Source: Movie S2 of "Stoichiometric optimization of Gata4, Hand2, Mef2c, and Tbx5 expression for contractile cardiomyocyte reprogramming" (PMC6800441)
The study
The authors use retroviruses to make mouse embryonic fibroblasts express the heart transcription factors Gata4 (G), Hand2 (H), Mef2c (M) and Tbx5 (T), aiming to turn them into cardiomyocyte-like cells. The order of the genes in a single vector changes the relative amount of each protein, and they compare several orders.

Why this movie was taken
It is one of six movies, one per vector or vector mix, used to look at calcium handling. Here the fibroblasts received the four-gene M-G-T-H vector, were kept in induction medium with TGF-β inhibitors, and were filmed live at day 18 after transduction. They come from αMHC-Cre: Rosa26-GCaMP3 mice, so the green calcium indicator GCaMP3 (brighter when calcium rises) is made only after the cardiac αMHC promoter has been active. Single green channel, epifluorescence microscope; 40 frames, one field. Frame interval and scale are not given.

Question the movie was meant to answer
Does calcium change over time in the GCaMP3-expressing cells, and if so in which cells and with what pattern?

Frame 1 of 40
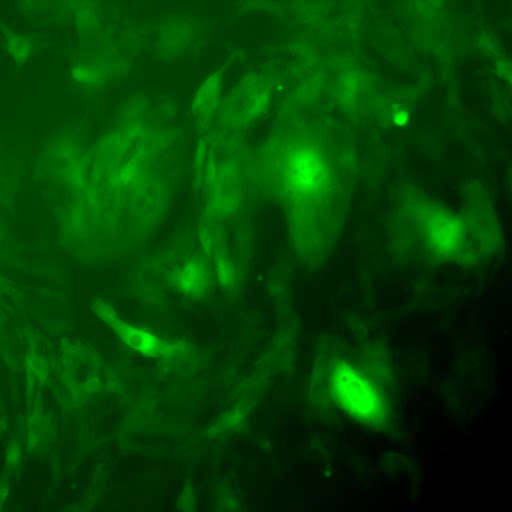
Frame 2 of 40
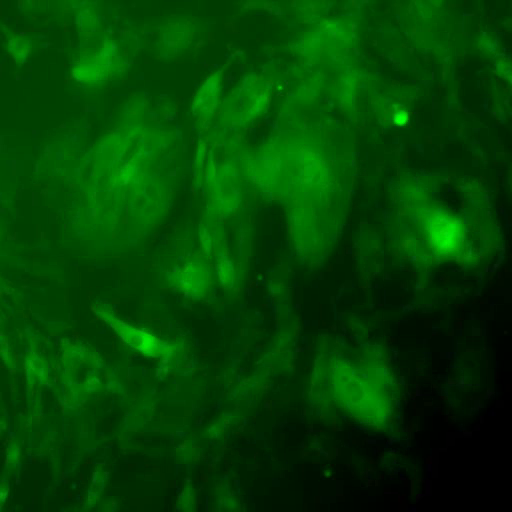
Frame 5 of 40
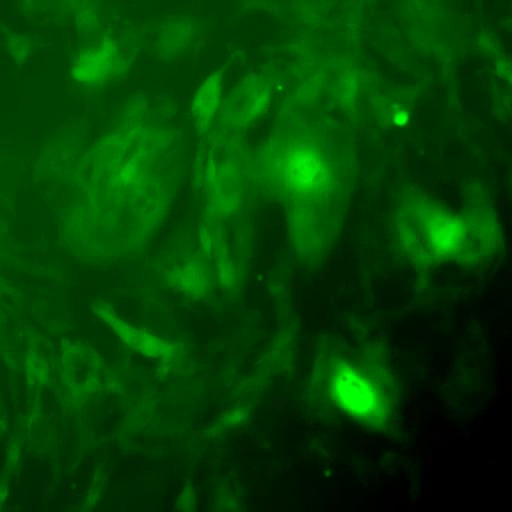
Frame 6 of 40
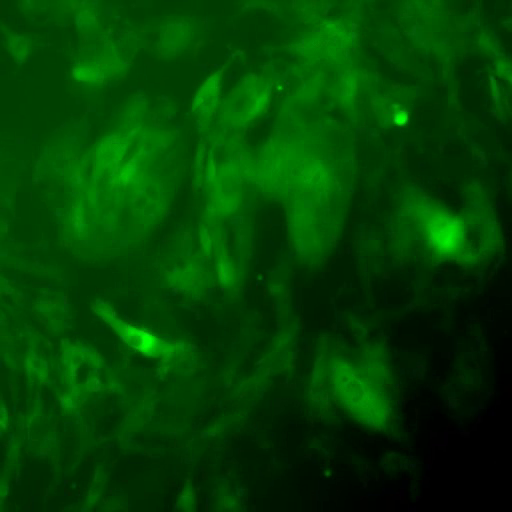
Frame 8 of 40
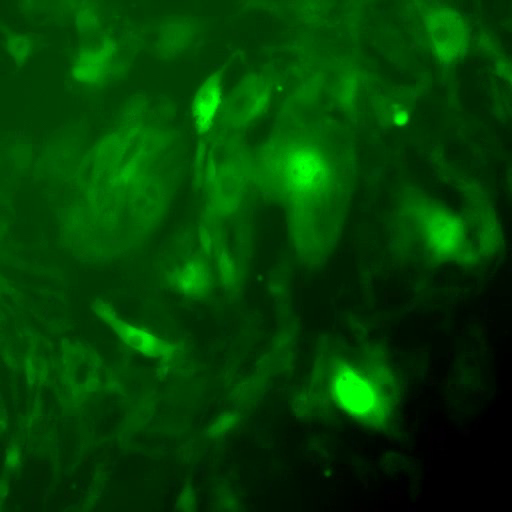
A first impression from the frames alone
Different apparent periods rule out one common beat, even with undersampling. Seen: apparent spacing is about 3 frames in the upper-right cell and upper-left patch, about 5 in the patch at the top and about 6 in the slender cell, each over several events. Known: all cells in a frame are sampled together, so if they shared one true period they would alias to one apparent period; delays between them would change phase only. Inference: the spread therefore points to truly different intrinsic rates, or to some cells following only every second or third beat of a driver, although the absolute rates are hidden. This is a stronger argument against a common pacemaker than counting shared rises. It fits cell-by-cell automaticity, perhaps from uneven conversion or different cardiac subtypes.

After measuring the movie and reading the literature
Some reprogrammed heart-like cells keep separate calcium rhythms
In one dish of fibroblasts turned towards heart cells, three of six cells checked flash with calcium at clearly different steady rates, so they are not all following one beat one-for-one; variable calcium rhythms between such cells were already known.

Mouse fibroblasts pushed towards a heart fate were imaged with a calcium indicator made after a cardiac promoter has been active. The first reader proposed that several cells have different apparent periods and so cannot share one beat, even though the movie samples slowly.

The limits come first. Fast imaging, pacing or uncoupling, and subtype staining would decide the mechanism, and none can be run here. The test against a driver with skipped beats is strong only for low ratios.

Three of the six named cells support the claim. The upper-right cell flashes every third frame, the patch at the top about every 4.7 and the slender cell about every 6.3, and their gaps differ pairwise. The other three do not: the upper-left patch cannot be told from the upper-right cell, the flat cell is not demonstrably regular, and the right-hand neighbour is irregular. Across the field, 12 of 45 active spots are periodic. Even the upper-right cell fades early and late.

The sampling argument holds. Cells imaged in the same frames with one true period show one apparent period, and no driver rate fits all three cells one-to-one or at ratios up to 2:1. At 3:1 none fits within measured limits, but wide limits allow solutions and random triples often fit, so higher or irregular block stays open. The top patch slows by about a fifth while the upper-right cell's spacing stays at three frames, which fixed division would not predict; yet the upper-right spectral peak also shifts by about 3% between halves.

Movie S1, made without Hand2, repeats the pattern. Six cells there run at 4.0 to 7.1 frames, often with rises resolved over several frames, and simple division of one rate does not fit them. One cell speeds up; slowing in two others does not survive correction. Movie S5 is suggestive, S3 weak and S6 essentially negative. Brightfield Movie S7 was unusable.

The best explanation is independent rhythm-making in individual cells. Weak coupling, uneven conversion, cardiac subtype and calcium source are inferences or open, and absolute rates are unknown because no frame interval is given.

The source paper counts flashing cells and analyses no rates (Fig. 3C). The biology is in print: reprogrammed mouse fibroblasts with GCaMP3 showed primary frequencies of 0.31-0.89 Hz and both regular and irregular cells (PMC3660533), and single reprogrammed cells fired at varied frequencies (PMC4579788). What is left as new is the side-by-side test, a modest refinement.

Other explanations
1. One driver with fixed 2:1 block: about 3%; no solution, and the slender cell slips by one frame against a 6-frame cycle. Fixed 3:1 or higher: about 7%; allowed at wide tolerance, disfavoured by unequal drift. Irregular, changing block: about 10%, not testable at this sampling.
2. Undersampling of one common beat, or uneven frame timing: about 2%; same-frame sampling gives one apparent period for one true period.
3. Irregular firing misread as a period: true for the right-hand neighbour, probable for the flat cell; rejected for the upper-right cell, top patch and, by event timing, the slender cell.
4. Partial local coupling: about 25%, compatible with the main explanation. Upper-right and upper-left share a mean of about 3 frames with offset 0-1 frame; two S1 cells near 7 frames start together and drift apart. Pairwise zero-lag synchrony in S2 is strong only between two spots of one cell (0.95); the next pairs (0.54-0.55) are at the minimum attainable p=0.025 and uncorrected.
5. Cardiac subtypes set the rates: untested, about 20%.
6. Store-driven, non-cardiac oscillation: untested; PMC3660533 argues for stores in non-contracting MEFs.

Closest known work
Nearest: PMC3660533 (opened). MEFs reprogrammed with GMT plus MYOCD/SRF or others, with GCaMP3: cells fast and regular or slower and irregular, per-cell spectra, primary frequencies 0.31-0.89 Hz; cites earlier oscillations of variable frequency. Same: cell type, indicator, per-cell spectra, varied rates. Differs: no Hand2 in the passages read; no common-driver or drift test in one field there. Left as new: only that side-by-side test.
PMC4579788 (opened): MEFs with GHMT-related reprogramming and A83-01; action-potential 'frequency and shapes varied', put down to a wide range of development. Differs: single-cell patch, day 9.
PMC6023490 (opened, review): GHMT gives mixed atrial, ventricular and pacemaker cells, about a third each, citing Nam 2014. No rates in the passages read.
PMC6482135 (opened): same group and reporter, flashing cells counted.
PMC7953844, PMC5578192 (opened): oscillation seen or counted; no rate comparison in passages read.
PMC2919844, PMC4302916: not available.

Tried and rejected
Drift and repeated frames. Field-wide synchrony across 29 spots: not found. Common driver with integer division: no solution at measured tolerances, but the test loses power from 3:1 upward; I withdraw the earlier wording that ruled out 3:1. Opposite drifts in S1: only the speeding cell survives correction. S7 as a fast recording: 228 of 342 frames unique, 38-frame compression flicker. Apparent periods of exactly 2.00 frames: sampling limit, not interpreted. Hand2-specific effect: not needed, S1 lacks Hand2. Edge streak in the upper-right cell at frame 29 might be a wave caught early; one frame, not claimed.

